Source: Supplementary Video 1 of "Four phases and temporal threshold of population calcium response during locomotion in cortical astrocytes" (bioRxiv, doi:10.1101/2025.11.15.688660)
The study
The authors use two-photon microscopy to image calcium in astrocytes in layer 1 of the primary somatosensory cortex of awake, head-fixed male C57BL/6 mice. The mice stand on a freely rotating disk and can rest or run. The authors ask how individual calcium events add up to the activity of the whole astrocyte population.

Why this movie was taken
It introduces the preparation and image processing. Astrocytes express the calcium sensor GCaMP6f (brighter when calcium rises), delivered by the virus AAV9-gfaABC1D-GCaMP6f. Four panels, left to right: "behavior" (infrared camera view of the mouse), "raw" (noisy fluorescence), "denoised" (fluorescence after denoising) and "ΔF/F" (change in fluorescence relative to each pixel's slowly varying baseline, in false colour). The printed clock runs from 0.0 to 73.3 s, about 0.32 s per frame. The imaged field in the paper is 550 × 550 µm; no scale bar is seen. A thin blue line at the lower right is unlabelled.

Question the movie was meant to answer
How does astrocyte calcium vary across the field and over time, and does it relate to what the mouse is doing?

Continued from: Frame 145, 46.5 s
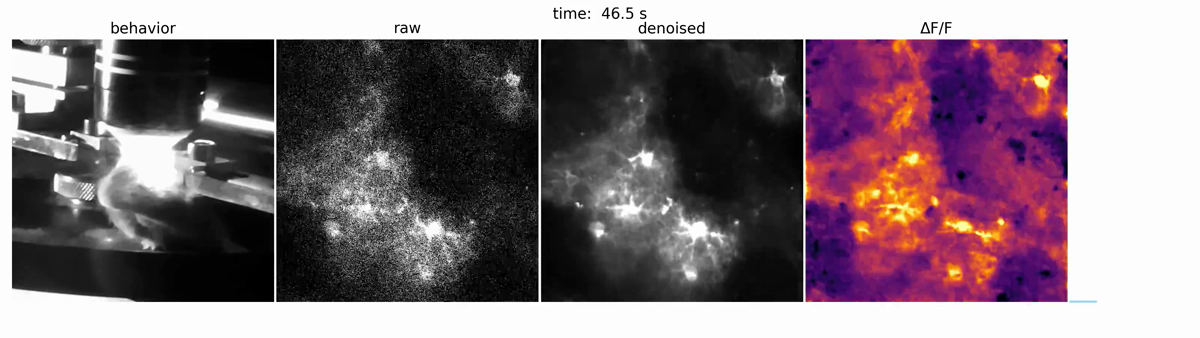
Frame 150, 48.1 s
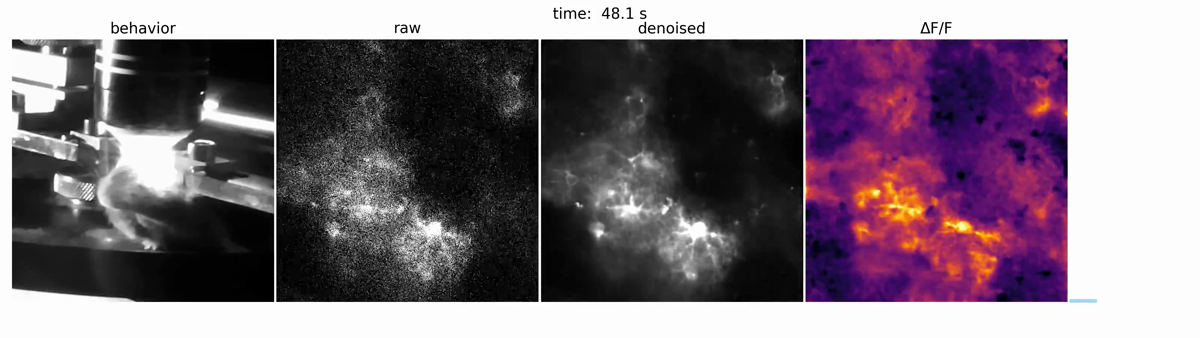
The astrocyte population keeps clearing calcium, and the cell bodies lead this phase. The corner soma, saturated at 46.5 s, falls to moderate ΔF/F by 47.2 s and soon leaves only a faint rim, while a process patch roughly 50 µm away holds its signal. This corrects my earlier suggestion that somata generally outlast processes: here the order reverses, so local stores, pumps and release timing probably matter more than compartment alone.

The soma above the branched astrocyte also empties by 47.2 s, whereas that astrocyte's branches still hold thin, bright streaks. The late star cell keeps a strong core, though it narrows, consistent with its late onset. Diffuse signal drains in place elsewhere, and the quiet band darkens further.

The presumed speed bar rises slightly around 47.2 s and falls back by 48.1 s, with little change in posture. No renewed calcium rise follows so far, but this movement may be too small or too recent, and the cells may be refractory.

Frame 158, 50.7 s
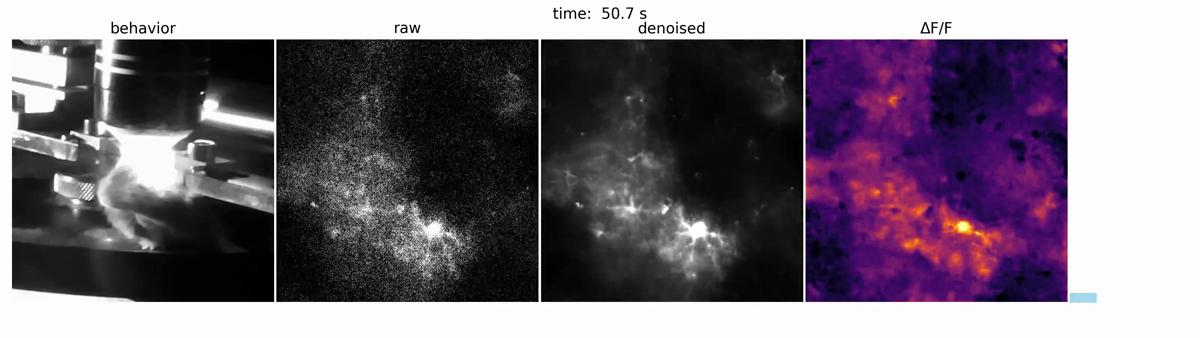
The astrocyte population drains towards baseline, and calcium in the late star cell narrows to its soma. The soma keeps its high ΔF/F as a rounder core by about 50 s, while the branch leading from it fades. Continued store release may be sustaining the soma while the branches clear. In this cell the soma outlasts its branches, unlike the branched astrocyte, whose streaks break into moderate fragments by 49.4 s. Clearance order is therefore cell-specific. The process patch near the corner soma also fades.

A small focus in a territory that is otherwise dimming sharpens from about 49 s and persists, so local release may be re-emerging as the shared response ends. The quiet band falls further, though its straight edge may come from image processing, so it should not be taken as a cell border.

The presumed speed bar is nearly zero until 49.7 s, then rises slightly at 50.4 and 50.7 s, to only about 3% of its height near 42 s, with no clear change in posture. This is a small twitch of the disk rather than a running bout, so it cannot test whether the population can be recruited again.

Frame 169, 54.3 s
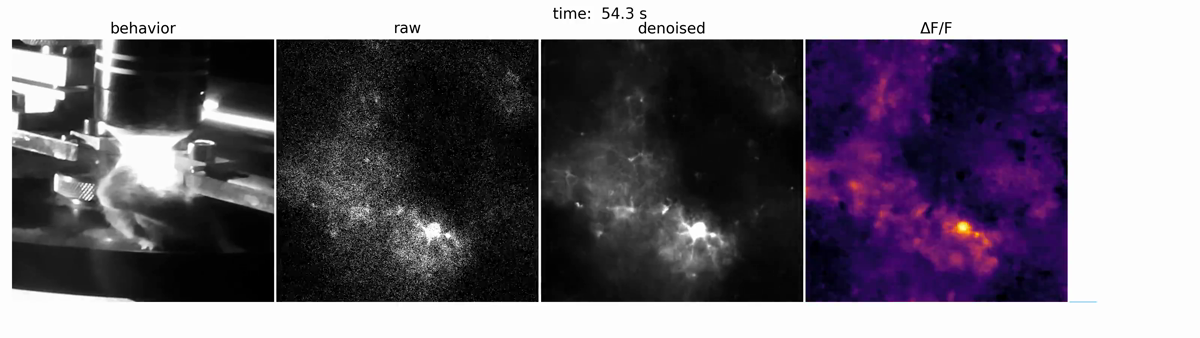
The astrocytes keep returning towards baseline, and the slight movement near 50.5 s does not recruit them again. The presumed speed bar is already shrinking at 51.4 s and nearly zero by 52.0 s, and ΔF/F keeps falling through 54.3 s. About 4 s have passed, longer than the initial lag of one to two seconds, but so small a movement probably releases too little noradrenaline to engage the population. It therefore says little about whether stores are depleted or receptors desensitised.

Diffuse calcium drains in place, though the fall nearly pauses between about 51.7 and 53 s, and the low-signal band broadens as its margins clear. Small foci follow their own timing: one fades by about 53 s while another persists, so some local release probably continues.

The late star cell's soma weakens only slightly. Its leading branch keeps fading along its whole length, somewhat faster at the far end than near the soma. The cell's remaining calcium is thus concentrated in the cell body, which fits prolonged somatic release, or slow clearance from a large, well-loaded compartment.

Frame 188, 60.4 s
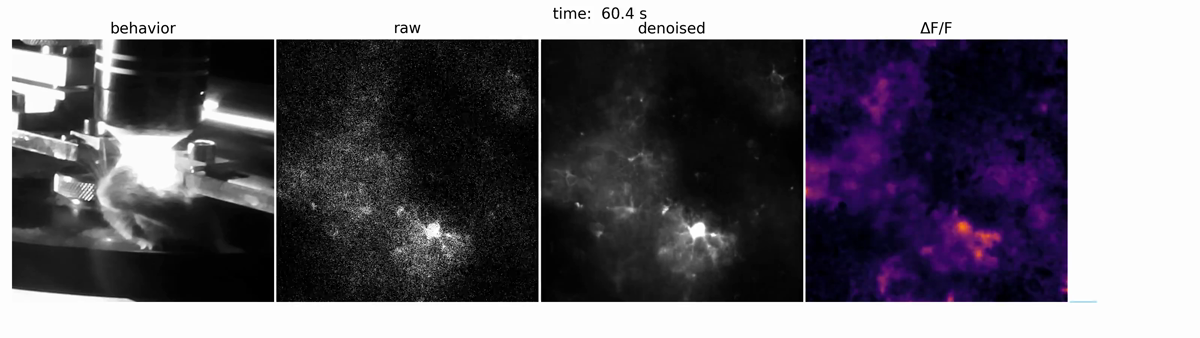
The astrocyte population drifts back to sparse, local signalling as the shared response drains away. The late star cell's soma loses much of its ΔF/F by 56.2 s, then holds a moderate level while small sites in its outer arbor switch on. The farthest, roughly 90 µm from the soma, rises by 56.2 s; a cluster about 50 µm away follows, briefly outshines the soma near 58.5 s and is fading by 60.4 s. No front links them to the soma, so these are probably separate store releases in processes, some perhaps belonging to a neighbour. Distal branches thus remain excitable while the soma drains.

Other brief foci appear far from this cell. The sharpest, only about 10 µm wide, flashes at 56.5 s and fades within about 2 s; a patch near one edge peaks around 59.4 s.

The presumed speed bar thickens from about 55 s, reaches about 5% of its earlier maximum at 57.5 s and collapses by 58.5 s. Local rises begin about a second after it starts, while diffuse calcium keeps falling. Small movements or the arousal behind them may therefore favour local release, which is clearly not refractory, without being strong enough to recruit the population.

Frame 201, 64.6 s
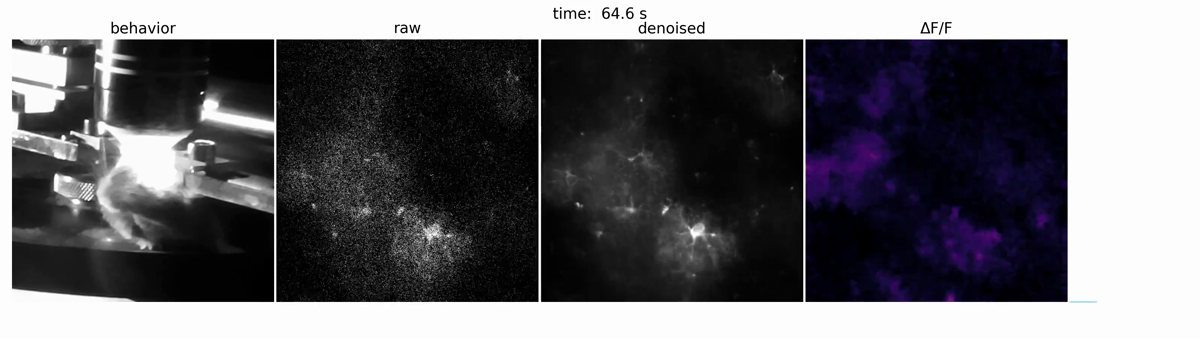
The late star cell gives up its last strong calcium. Its soma and the cluster of sites in its arbor dim together, mostly between 61.1 and 63.5 s. By 64.0 s the soma barely stands out in ΔF/F, and it has dimmed in the denoised image, leaving faint, diffuse signal across the cell. By 64.6 s soma and arbor are at similarly low levels, so release has probably stopped in both and pumps dominate; neither compartment clearly outlasts the other.

The wider population drains in place, at different rates: a territory beyond the star cell falls almost to baseline, while another near the field edge keeps weak signal. Brief local release continues: two foci roughly 140 µm apart stand out at 61.7 s, then fade within seconds without spreading. Both sites had already flashed between 56.5 and 58 s, so they are recurring hotspots, perhaps places where stores refill quickly or synaptic input persists.

The presumed speed bar thickens only slightly around 61 s, just before the two foci appear, and no population rise follows by 64.6 s. So weak a movement barely tests population refractoriness, but local sites may be sensitive to it.

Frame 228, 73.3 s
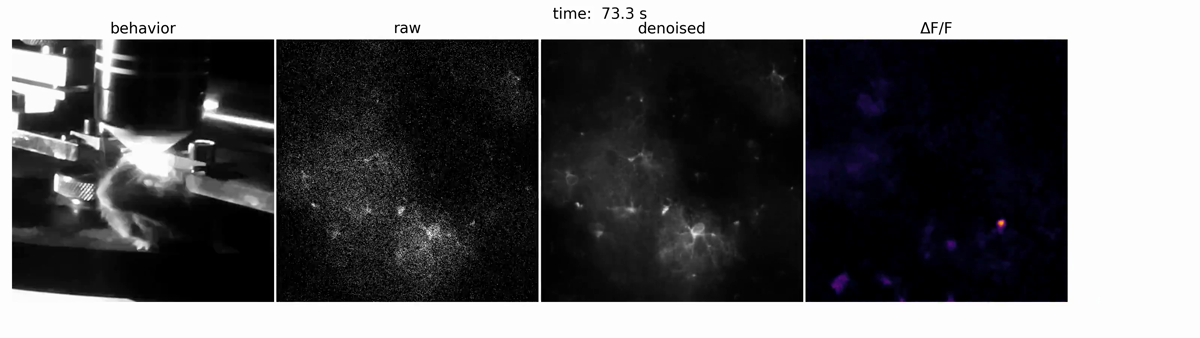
The astrocyte population completes its return to sparse, local signalling. Diffuse calcium drains in place until most territories are near baseline by about 70 s, including the late star cell, so pumps have largely cleared the shared response some 30 s after its peak.

Microdomains remain excitable. One patch sharpens around 67.5 s and then fades, a weak site near a field corner emerges by 70.4 s, and a compact focus about 15 µm across lights up within half a second at about 70.7 s. This last focus lies roughly 90 µm from the star cell's soma and does not spread. In the denoised image it peaks near 71.4 s and loses about half of its rise by 73.3 s, so its calcium is already clearing; the ΔF/F panel hardly updates in the last second and hides this. It probably reflects release confined to fine processes.

The presumed speed bar thickens slightly near 66.5 s and again from 70.7 to 72.3 s, peaking at about 5% of its earlier maximum. No population rise follows, but these movements are weak and the movie ends soon after. The two modes therefore coexist: local events continue around rest, while the one widespread rise followed running onset.

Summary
Cortical astrocytes signal in two modes here. From 0 to about 29 s, with the mouse essentially resting, small parts of cells raise calcium for seconds without recruiting neighbours. Movement begins by about 29 s, and the unlabelled bar, very probably running speed, grows from 30.4 s. ΔF/F appears at scattered sites at 31.3 s, is broad by 32.3 s, reaches half of its peak near 35 s and peaks near 37.8 s. Onset times show no gradient across the field, and several somata switch on after the processes around them. This fits a shared drive, probably noradrenaline acting through α1 receptors, IP3 and store release, as known from other work; the movie does not show these molecules. Calcium then clears patchily, although running is fastest near 42 s, when one edge soma rises a second time. Clearance order differs between cells: the star-shaped astrocyte's soma outlasts its branches, while elsewhere branches or process patches outlast nearby somata. Pumps probably return most territories to near baseline by about 70 s. Local events continue, the last near 71 s.

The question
The movie answers this partly. Variation across the field and over time is clear: sparse sites at 0.0 s, early hotspots at 33.6 s, near-field-wide but uneven activity at 37.2 s, residual cells and branches at 48.1 s, and a single compact focus after 70.7 s. The link to behaviour is suggestive: the one widespread rise followed movement onset by about two seconds (one second after the bar) and outlasted changes in speed. Calcium did not simply track speed, because it fell during the fastest running. Some local events arose with the bar flat (about 3 and 6 s), but others followed tiny bar flickers. With one mouse and one large response, the movie cannot establish cause or separate running from arousal.

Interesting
1. The star-shaped astrocyte's soma reached half of its maximum about 3.5 s after its arbor (39.7 versus 36.2 s), close to the median soma lag of 4.7 s reported during locomotion (PMC10278990). It may need a threshold of arbor activity, put at about 23% in sensory-evoked responses (PMC11649242). Confidence: moderate for the delay, low for the cause, because the soma first dimmed about 15–25% below rest, which could be a focus shift. Test: volumetric imaging with a calcium-independent reference fluorophore, and IP3R2 deletion.

2. Fast running near 42 s did not restore the population rise. The population may be refractory through depleted stores or inactivated receptors; other work found that a second run within 30 s evokes about a third of the first astrocyte response (PMC10278990). Confidence: low to moderate, since this was one continuous bout; later movements (about 50.5, 57 and 71.5 s) reached only 3–5% of maximum speed and test nothing. Test: matched running bouts at varied intervals, with noradrenaline and store-calcium sensors.

3. Local rises tended to follow small flickers of the speed bar by about 1 s, both before running and after 53 s, and local activity was lowest when the bar was completely flat (21–29 s). Tiny movements or micro-arousals may nudge microdomains without recruiting whole cells. Confidence: low to moderate, as flickers are few, though no image shift accompanied those checked before running. Test: longer rest recordings with pupil tracking, fine movement sensing and α1 block.

